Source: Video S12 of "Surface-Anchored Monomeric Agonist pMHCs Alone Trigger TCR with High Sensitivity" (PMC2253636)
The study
The authors put primed CD4+ T cells from AD10 TCR-transgenic mice on artificial or real antigen-presenting surfaces, and ask which features of the surface and of the T cell matter for starting TCR signalling. Intracellular calcium is one readout.

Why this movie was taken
It is a control for experiments using cytochalasin D, a drug that depolymerises actin. AD10 T cells were treated with 10 µM cytochalasin D for 1 h at 37 °C and attached to poly-L-lysine-coated cover glass in a flow chamber. Biotinylated anti-Vβ3 antibody KJ25 (10 µg/ml), which binds their TCR, was introduced for 10 min and washed away; then streptavidin (10 µg/ml) was introduced to crosslink it. Single panel. Pseudocolour shows intracellular calcium (by the Methods, the fura-2 340/380 nm ratio); no colour key is printed, but blue is presumably the low end. Playback is 50 times real time; the Methods give 5 s between frames for calcium imaging, not restated for this movie. No clock or scale bar.

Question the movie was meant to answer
Does calcium in cytochalasin D-treated T cells change during antibody binding or crosslinking, and if so when and in how many cells?

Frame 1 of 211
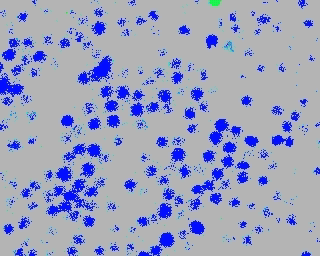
These are primed AD10 CD4+ T cells, held on poly-L-lysine by charge and treated with cytochalasin D, so their actin cortex should be largely disrupted. In T cells generally, TCR engagement lets Lck phosphorylate the CD3 ITAMs. ZAP-70 and LAT then activate PLCγ1, IP3 releases calcium from the ER, and STIM/Orai channels sustain the rise while pumps oppose it. Actin supports spreading, receptor transport and pulling on bound ligands, and can also influence the later calcium steps. Here the ligand comes in solution: bivalent KJ25 can at most pair TCRs, whereas tetravalent streptavidin can gather the biotinylated antibody, and the TCRs it holds, into larger clusters. A calcium rise would show that the pathway from TCR to calcium still works without intact actin, so a failure to respond on another surface could not be blamed on a poisoned cell.

At this moment the population is at rest: nearly all of the hundred-plus cells sit at the presumed low end of the fura-2 ratio, so neither the drug nor the poly-L-lysine has broadly raised calcium. One cell at the field's edge already has a higher ratio, perhaps from spontaneous activity or damage. The sparsely speckled cells are probably weakly dye-loaded, making their ratios less reliable.

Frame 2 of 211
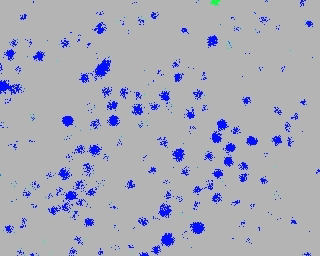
The T cells stay at resting calcium: every cell that can still be read remains at the presumed low end of the fura-2 ratio, and no new cell has risen. In these cells, calcium leak and pumping therefore appear still to be in balance. The one cell with a higher ratio at the field's edge is still elevated, with no sign that its state is shared by neighbours.

Nearly all cells look smaller or more speckled at once, but they keep their places, so this is probably a drop in detected dye signal (focus, illumination or masking) rather than cells shrinking, detaching or changing calcium. Some cells that were solid are now speckled too, so speckling cannot be read simply as poor dye loading, as I suggested earlier; it marks a signal close to the detection limit. Cells that have nearly vanished from the display cannot be scored as non-responders.

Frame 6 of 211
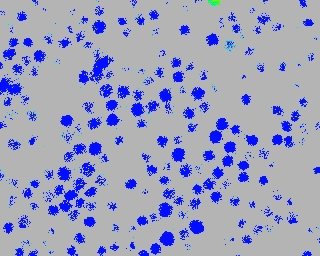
The T cells are still at rest. As their dye signal recovers over roughly 20 s, almost every cell reappears in its old place at the presumed low end of the fura-2 ratio. Cells I could not score in the last note can now be read as resting. They evidently stayed attached and kept their dye, which supports a passing loss of detected signal, probably focus, over a change in the cells. Returning cells fill in without a shift in ratio, so their apparent growth is not spreading.

The edge cell remains elevated. A weakly detected cell a short way below it shows a slightly higher ratio than its neighbours, but it already did when the signal was faint, and so near the detection limit this may be noise.

The frames do not show whether KJ25 has entered yet. If it has, binding has not triggered a detectable population response; if not, this is simply a steady baseline.

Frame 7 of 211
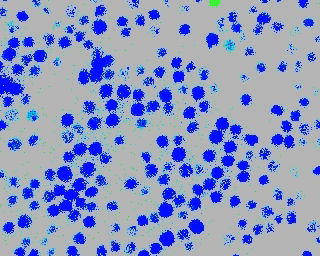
The T cells are still holding calcium at rest. Every strongly signalling cell stays at the presumed low end of the fura-2 ratio while its dye signal keeps recovering in place, so there is still no population response to whatever is in the chamber.

The only upward shifts are small and sit in weakly signalling cells. The cell below the edge cell has filled in at a slightly raised ratio, and one near the opposite side of the field now reads similarly across most of its area. Random noise, which I suggested for the first, fits less well now. But specks with intermediate ratios have also appeared between cells, where there is no cytosol, so added background light is probably pulling faint cells toward its own ratio. A modest calcium rise in these two cells remains possible, and would need to persist or grow to count as TCR signalling. The edge cell remains elevated.

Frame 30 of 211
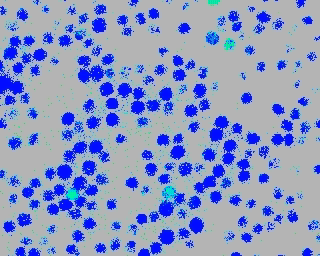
A few T cells are now raising cytosolic calcium, one at a time, while the great majority stay at rest. A strongly signalling cell in the lower-middle group rises first, at about 1.3 min, and is still raised over a minute later. A cell in the crowded lower-left cluster follows, climbing from rest to a higher ratio within about 40 s. A large, well-loaded cell near the edge cell climbs over about 25 s to a similar ratio, then is already falling back some 10 s later. All three read clearly at rest beforehand, so background light cannot explain them, and the last shows that pumps and store refilling can cut a rise short within seconds.

The weak cell below the edge cell has also climbed, making a real rise likelier there, whereas the one across the field has fallen back, so its shift was not sustained. The edge cell has declined slightly.

Such scattered timing suggests cells crossing a signalling threshold individually, perhaps as KJ25 pairs TCRs, but spontaneous calcium activity fits equally well without a marked antibody arrival. Either way, at least some drug-treated cells can still raise calcium.

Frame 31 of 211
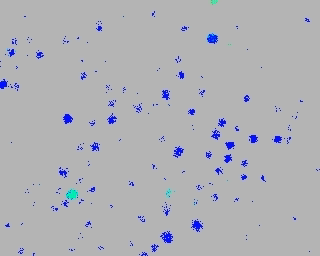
The T cells' calcium state has not visibly changed over these 5 s or so: the responder in the lower-left cluster holds its raised fura-2 ratio, and the resting cells that can still be read remain low. A rise that outlasts a sudden loss of signal is unlikely to be a detection artefact, so this cell is probably still balancing calcium entry or release against pumping. The lower-middle cell also reads high in its few remaining pixels, as does the edge cell. The weak cell below the edge cell has nearly vanished and cannot be scored, while its better-detected neighbour still reads marginally above rest.

The specks between cells disappeared together with most cell signal, which fits a drop in illumination or a stricter detection cut-off better than the focus loss I favoured earlier. The dip cannot be taken as antibody arriving or as cells detaching. One faint cell right of the lower-middle responder now has mixed ratios, too few pixels to call a response.

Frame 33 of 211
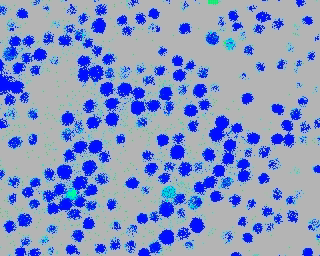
The T cell population remains at resting calcium, with only a few scattered cells elevated. Over about 10 s nearly every cell that had faded returns in place, mostly in the last 5 s, and reads at the presumed low end of the fura-2 ratio. The lost signal was therefore hiding neither a widespread response nor detachment.

The lower-left responder moves to a slightly higher ratio while its touching neighbours stay low, so its calcium rise is still its own and does not spread by contact. The edge cell shifts up in the same step, though, so some of this may be a shared measurement offset. The lower-middle cell now reads lower across its recovered area, which may mean pumps and store refilling are overtaking entry, but needs confirmation. Its faint neighbour to the right is still intermediate, making a modest rise more plausible.

Many other weak cells look intermediate as background specks return at higher ratios, so I would not count them as responders.

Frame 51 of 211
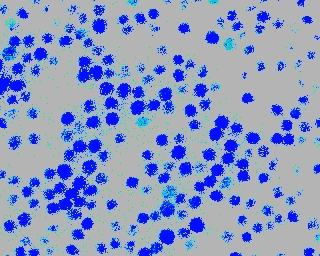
T cells are producing unsynchronised calcium transients of very different lengths, while most of the population stays at rest. The lower-left responder falls over about 50 s to near baseline and then stays there, so pumping and store refilling can still clear its calcium without intact actin.

Around the lower-middle responder, a strongly signalling cell just below it climbs from rest within about 15 s, peaks, then loses most of its rise over the next minute. The neighbour to its right, which I had called only plausible, rises clearly and recovers, confirming a response. The lower-middle cell itself rises again before easing down, so the recovery I suggested last time was premature; it has now been raised for nearly three minutes. These near-coincident rises could reflect a shared local stimulus or chance; a cell lying among them stays low, arguing against simple spread by contact.

A weak central cell has been rising slowly over the last 40 s or so. The shorter spikes suggest store release with little sustained entry, while the long rise in the lower-middle cell probably needs calcium entry as well. Either pattern could be spontaneous or come from weak TCR pairing.

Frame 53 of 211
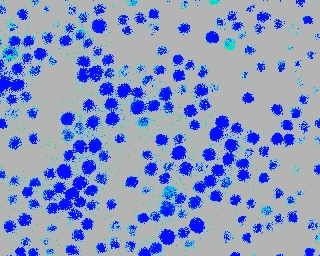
The T cells continue their scattered, individual calcium signals, with no population response over these 10 s. The weak central cell I described as rising dips slightly but stays clearly above its earlier level, so it is not clearing its calcium; a rise held this long probably needs continued release or entry rather than one brief emptying of the store. Meanwhile three cells far apart climb: one at the left border, one among the lower-right cells, and the already elevated cell beside a large, strongly loaded resting cell near the upper border. The lower-middle cell and the one just below it stay moderately raised.

Overall detected signal dipped midway and then returned to much its earlier level, so these opposite changes are unlikely to come from a shared measurement shift. All three rising cells are fairly weakly detected or small in amplitude, however, so the size of their rises is uncertain.

A sudden synchronous trigger such as crosslinker arrival would be expected to recruit many cells together. Sporadic signalling, spontaneous or from weak TCR pairing, still fits best.

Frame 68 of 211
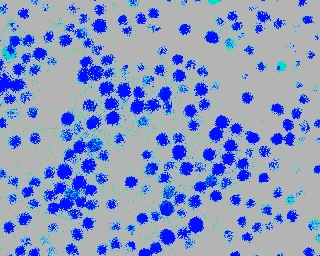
The T cells are recruiting new calcium responders one by one, while most stay at rest. A strongly loaded cell left of centre climbs gradually, over about 35 s. The lower-left responder fires again after almost two minutes at rest, one cell in the right-hand group rises modestly, and two weaker cells at the lower right also rise. Toward the upper right, a high fura-2 ratio appears over most of one cell within 5-10 s and remains a minute later, but a low patch persists at the cell's edge and the outline grows. This may be a high-ratio cell that settled against a resting one rather than a resting cell that responded.

Several of these rises last 25 s or more, which probably needs some store-operated entry. Recovery continues alongside: the responder just below the lower-middle cell returns close to rest, the one beside the large upper resting cell falls partway, and the earlier lower-right responder largely recovers. The weak central cell and the lower-middle cell remain raised.

Onsets are spread over about 40 s and touching neighbours stay low, which argues against an abrupt crosslinking response. Recruitment may be increasing slightly, as gradual KJ25 binding might produce, but spontaneous activity remains possible.

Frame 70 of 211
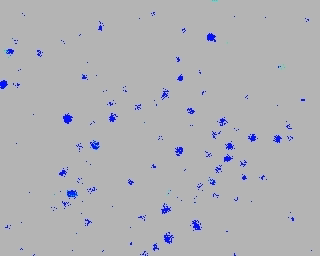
The T cells show no new calcium event over these 10 s or so, and some of the recent rises are persisting. The strongly loaded cell left of centre and the responder in the lower-left cluster keep a raised fura-2 ratio across most of their remaining pixels, while resting cells detected as well as they are stay low. That contrast supports calcium entry or release still offsetting pumping in these two cells. The upper-right responder and the lower-middle cell also still read high, but in only a few pixels.

The responder in the right-hand group now reads close to rest. The left-border cell has a low core with a raised fringe, which could be partial recovery or an overlapping resting cell. Both need confirmation, because detected signal has collapsed across the field, as it did before. Cells that have vanished cannot be scored, so a response hidden among them cannot yet be excluded.

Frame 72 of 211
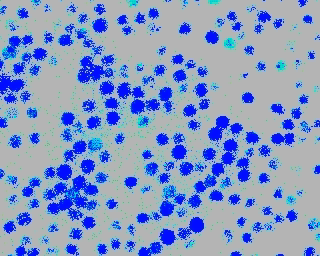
The T cells are sustaining the calcium rises already under way, while the population remains at rest. As detected signal returns, most cells that had vanished reappear in place at the presumed low end of the fura-2 ratio, so the dip was not hiding a broad response.

The strongly loaded cell left of centre holds a clearly raised ratio, and its touching neighbour stays low. The lower-left cluster responder, the upper-right cell and the cell beside the large upper resting cell also remain elevated. In these cells, entry through store-operated channels is probably still offsetting pumping, despite the actin drug. The lower-middle cell eases slightly.

The right-hand-group responder regains a mildly raised ratio before easing again, so calling it close to rest was premature. The left-border cell is still largely raised, making recovery there less likely.

Weak cells with intermediate ratios are not convincing responders, because background specks have returned around them. Nothing here yet resembles a synchronous crosslinking response.

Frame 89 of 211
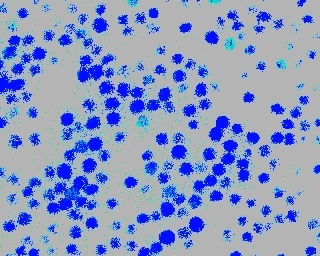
The T cells' calcium transients are turning over: some responders recover as others start, and most cells still rest. The strongly loaded cell left of centre falls to near rest within about 45 s and stays there, so store-operated entry probably wanes and pumping takes over. Its touching neighbour, low until now, reads mildly raised at the end. That could be delayed influence or chance.

A strongly loaded central cell rises and recovers within about 40 s, a well-detected cell at the bottom border does the same over about 75 s, the cell just below the lower-middle responder repeats a small rise, and one to its right climbs before easing. The lower-left responder stays raised. The left-border and lower-right responders largely recover, while the upper-right cell and the one beside the large upper resting cell stay raised. Repeated firing suggests that drug-treated cells can refill and reuse their stores.

Late on, weak cells across the field read higher together, then revert within about 5 s. Strongly loaded cells mostly stay low, pointing to a measurement offset rather than crosslinking.

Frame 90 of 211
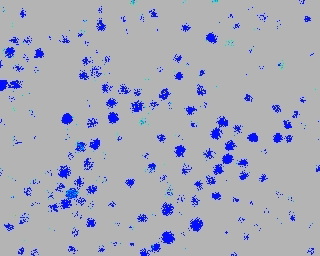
The T cell population stays at rest over these 5 s or so, with calcium still raised in only a few cells. The responder in the lower-left cluster holds its raised fura-2 ratio while the cells touching it stay low. It stands out more only because its neighbours' signal has faded; its own ratio has not stepped up. Holding a raised level probably means that release or calcium entry still offsets pumping there.

The neighbour of the recovered cell left of centre keeps a raised core, making its late rise more credible. The cell to the right of the lower-middle responder now reads near rest. The upper-right cell and the one beside the large upper resting cell still read high, but in few pixels.

Detected signal has collapsed across the field again, taking most background specks with it, so vanished cells cannot be scored. The cells that remain show no synchronous crosslinking response.

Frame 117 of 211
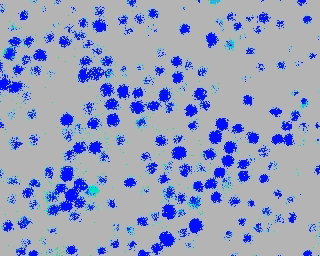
The T cells keep turning over individual calcium transients, with no population response. The lower-left responder rises again to a clear peak about 20 s into this period, then reaches rest within about 30 s while its touching neighbours stay mostly low. The cell just above it and the neighbour of the recovered cell left of centre clear smaller rises over the same period. The lower-middle cell is also back near rest after about six minutes raised, and the high ratio at the upper-right cell fades. Even prolonged rises therefore end, with pumping overtaking entry.

In the last minute or so, new cells take over. One at the cluster's right side, clearly resting beforehand, jumps within about 5 s to one of the highest ratios in the field and keeps edging up. A weaker cell on the opposite side jumps as abruptly and eases over about a minute; one near the right border stays raised for over a minute, and the left-border cell fires again.

These late jumps show that drug-treated cells can mount clear, abrupt rises, but isolated, staggered onsets still suggest spontaneous activity or weak TCR pairing rather than crosslinking.

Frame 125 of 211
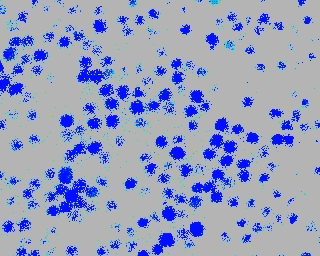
The T cells are mostly clearing calcium, and the population stays at rest. The cell at the cluster's right side holds its large rise for about 15 s, then falls steadily to near baseline over the next 25 s or so. Even a big rise is therefore quickly reversed, with pumping and store refilling probably overtaking release or entry. The raised cells near the left and right borders also return to rest, and the lower-middle cells ease. The cell beside the large upper resting cell and the edge cell remain elevated.

The strongly loaded cell at the top of the lower-left cluster reads slightly raised at the end, having been resting just before; this possible onset needs confirming.

A high-ratio body appears near the upper border and another right of centre, each for about one frame; these are probably loose cells or debris drifting through, not attached T cells responding. They may indicate flow in the chamber, but do not show which reagent is present. No synchronous crosslinking response has appeared.

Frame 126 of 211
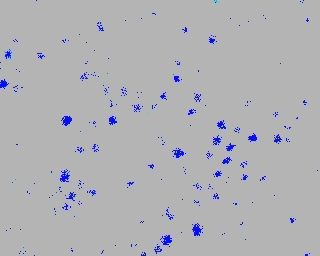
The T cells show no new calcium response over these 5 s or so: nearly every cell still detected stays at the presumed low end of the fura-2 ratio. The possible onset at the top of the lower-left cluster has not grown. That cell's remaining pixels read at or barely above rest, so the slight rise in the last note may have been a small fluctuation rather than the start of a store-driven response. The cell at the cluster's right side stays near baseline with a trace of elevation, consistent with pumping nearly completing its recovery.

The edge cell still reads high in a few pixels. A left-border cell has a low core with some raised rim pixels, too few to call renewed activity. Detected signal has collapsed field-wide again, and the raised cell beside the large upper resting cell has vanished, so its state is unknown, not recovered. The dip itself, like earlier ones, is no evidence of streptavidin arriving or cells detaching.

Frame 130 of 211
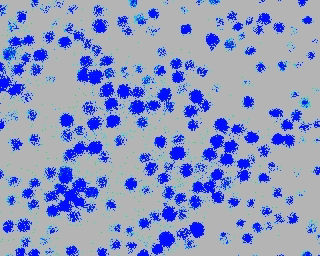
The T cell population remains at resting calcium. As detected signal returns over about 20 s, nearly every hidden cell reappears in place at the presumed low end of the fura-2 ratio, so that dip concealed no crosslinking response.

The strongly loaded cell at the top of the lower-left cluster reads mildly raised throughout the recovery, while most cells around it stay low. My doubt about its onset in the last note was therefore premature: it is probably a small real rise, with modest release or entry roughly matched by pumping, and it is not growing into a large transient. The cell at the cluster's right side keeps only a trace of elevation.

A left-border cell also stays mildly raised, so its high rim pixels probably did reflect raised calcium. The cell beside the large upper resting cell returns only moderately raised, and the edge cell eases. Weaker intermediate cells remain uncertain among returning background specks. This still looks like sporadic, low-level signalling.

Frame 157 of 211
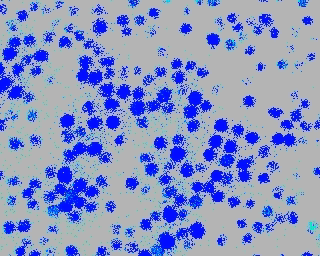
Most T cells stay at resting calcium even as the chamber is apparently disturbed, while a few keep firing individually. Diffuse, high-ratio material crosses the field, overlying gaps as well as attached cells, and is gone again within about 5 s. It is probably loose cells or debris carried by flow, so ratios beneath it cannot be scored. A wash could explain it, or another solution change, but the reagent is unmarked. Strongly loaded cells still read low about 45 s later, so no synchronous crosslinking response has followed.

One cell in the right-hand group rises from rest before the disturbance, peaks, then declines over roughly 70 s, suggesting release and perhaps entry that pumping overtakes. The cell atop the lower-left cluster and the left-border cell have recovered. A cell deeper in that cluster is now raised, and its lower-left neighbour and a cell at the bottom border read raised at the end; a weak cell toward the right border has been raised for about 25 s. These few late rises could be early crosslinking responses, but resemble the earlier sporadic activity.

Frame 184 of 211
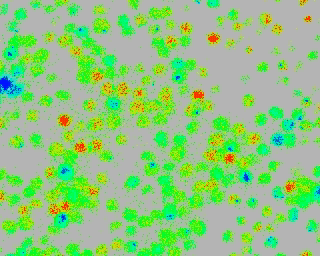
Nearly the whole T cell population now raises calcium together, the synchronous response missing until now. The first cells rise within about 5 s of a clump appearing near the right border, as detected signal briefly drops. About 70% of readable cells are clearly up within 10-15 s and about 95% within 20-25 s. A few strongly loaded stragglers follow by about 45 s. The typical strongly loaded cell peaks about a minute after onset, many near the top of the scale.

The onset, about 13 min in at 5 s per frame, coincides with fresh material carried in, which makes a solution change at that moment likely and fits streptavidin clustering KJ25-bound TCRs. Arrival itself is unmarked, so another solution change is not excluded. The contrast with the earlier sporadic transients suggests antibody binding alone was a weak trigger. Actin disruption evidently does not block this rise.

Over the last minute most cells ease to intermediate ratios without returning to rest, probably as store release wanes and calcium entry partly balances pumping. A left-border cell stays low, and one of the right-hand pair rises late and only partly. These exceptions argue against a uniform measurement offset. The clump arrived with the flow, so I exclude it from the count.

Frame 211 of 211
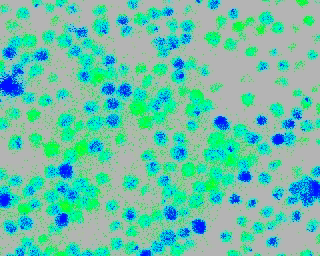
The T cells are now clearing the calcium they raised together, each at its own pace. Most keep falling over about 2 min 15 s, and a typical strongly loaded cell is down to half its displayed peak about 2.5 min after onset. The highest ratios are largely gone within the first minute. By the end only about one strongly loaded cell in sixteen is back at its resting ratio; roughly a third more are low but still raised, including an adjacent pair left of centre that had been high, and most stay at intermediate ratios. Pumping and store refilling evidently outpace release and entry, but for most cells recovery is unfinished. Faint cells match the background specks and cannot be trusted.

The clump near the right border falls too, so it probably contains responding T cells, not just debris.

Ligand loss, TCR down-regulation or weakened entry could each explain the decline. In the authors' companion movie of untreated cells the ratio falls over a similar time, so loss of actin need not be the cause. Overall, probable antibody binding accompanied only scattered transients, whereas probable crosslinking raised nearly all cells. TCR-to-calcium signalling therefore works despite cytochalasin D, though this does not show that the response is full-sized.

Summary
T cells convert TCR clustering into cytosolic calcium through kinases, PLCγ1, IP3-driven store release and Orai entry, while pumps restore rest (known from other work). Here, at 5 s per frame, cytochalasin D-treated cells began at rest. The first clear responder rose at about 1.3 min. Until about 13 min a minority, roughly 20 to 35 of about 180 cells depending on the threshold, fired individually. Some rises cleared within a minute, one strongly loaded cell stayed raised for about six minutes, a few fired repeatedly, and neighbours usually stayed low. At about 12 min loose material crossed the chamber for a few seconds without a response. At about 13.1 min a clump arrived, probably with flow, and the population rose with it: about 70% of cells within 10-15 s, about 95% within 20-25 s, and strongly loaded stragglers by about 45 s. Ratios peaked about a minute after onset, then fell at different rates until 17.5 min. Only a few strongly loaded cells reached rest; most still read above it, although raised background inflates faint cells. Probably crosslinking clusters TCRs well enough to trigger this pathway despite actin disruption. On stimulatory anti-CD3 surfaces, by contrast, depolymerising actin with cytochalasin D impairs early and late TCR signalling [PMC4355629].

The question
Largely yes, and the contrast is strong. Before about 13 min only scattered cells changed. Frames 31 and 70 show a few raised cells among a resting majority, frame 125 is still almost entirely at rest, and so is frame 157. Between frames 158 and 162 nearly all cells respond; by frame 184 they are easing, and frame 211 shows the decline still unfinished. This fits little response to antibody binding and a near-universal response to streptavidin. Reagent arrivals are unmarked, so the assignment rests on the protocol, the timing and the flow-borne clump at onset. The authors' companion movie of untreated cells shows the same pattern, with few low responses during incubation, then a near-synchronous rise and a decline over a similar time. Displayed ratios cannot settle whether the two responses are equal in size.

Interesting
1. Isolated cells fire, some repeatedly, before the population response. This could be spontaneous store cycling or weak signalling from TCR pairs. The transients are clear; their cause is not. Drug-treated cells on antigen-pulsed B cells, without KJ25, show no comparable transients in the authors' companion movie, which favours the antibody if the display scale is similar. Compare no antibody, isotype control, KJ25 Fab and bivalent KJ25, with and without Lck inhibition.

2. Calcium declines unevenly after the synchronous rise. TCR loss, fading ligand, stronger pumping or reduced Orai entry could explain it; the similar decline in untreated cells argues against a cause specific to actin loss. I am confident of the decline, less so of endpoint ratios, because background rose. Measure entry by manganese quench or calcium re-addition, and track surface TCR in treated and untreated cells.

3. A few cells respond late, partly or not at all, including a left-border cell that stayed low while most rose. They may bind less KJ25, receive streptavidin late, or be unhealthy. I am moderately sure they differ, since some are strongly loaded. Image labelled KJ25 and streptavidin alongside calcium, then add ionomycin to test dye and stores.

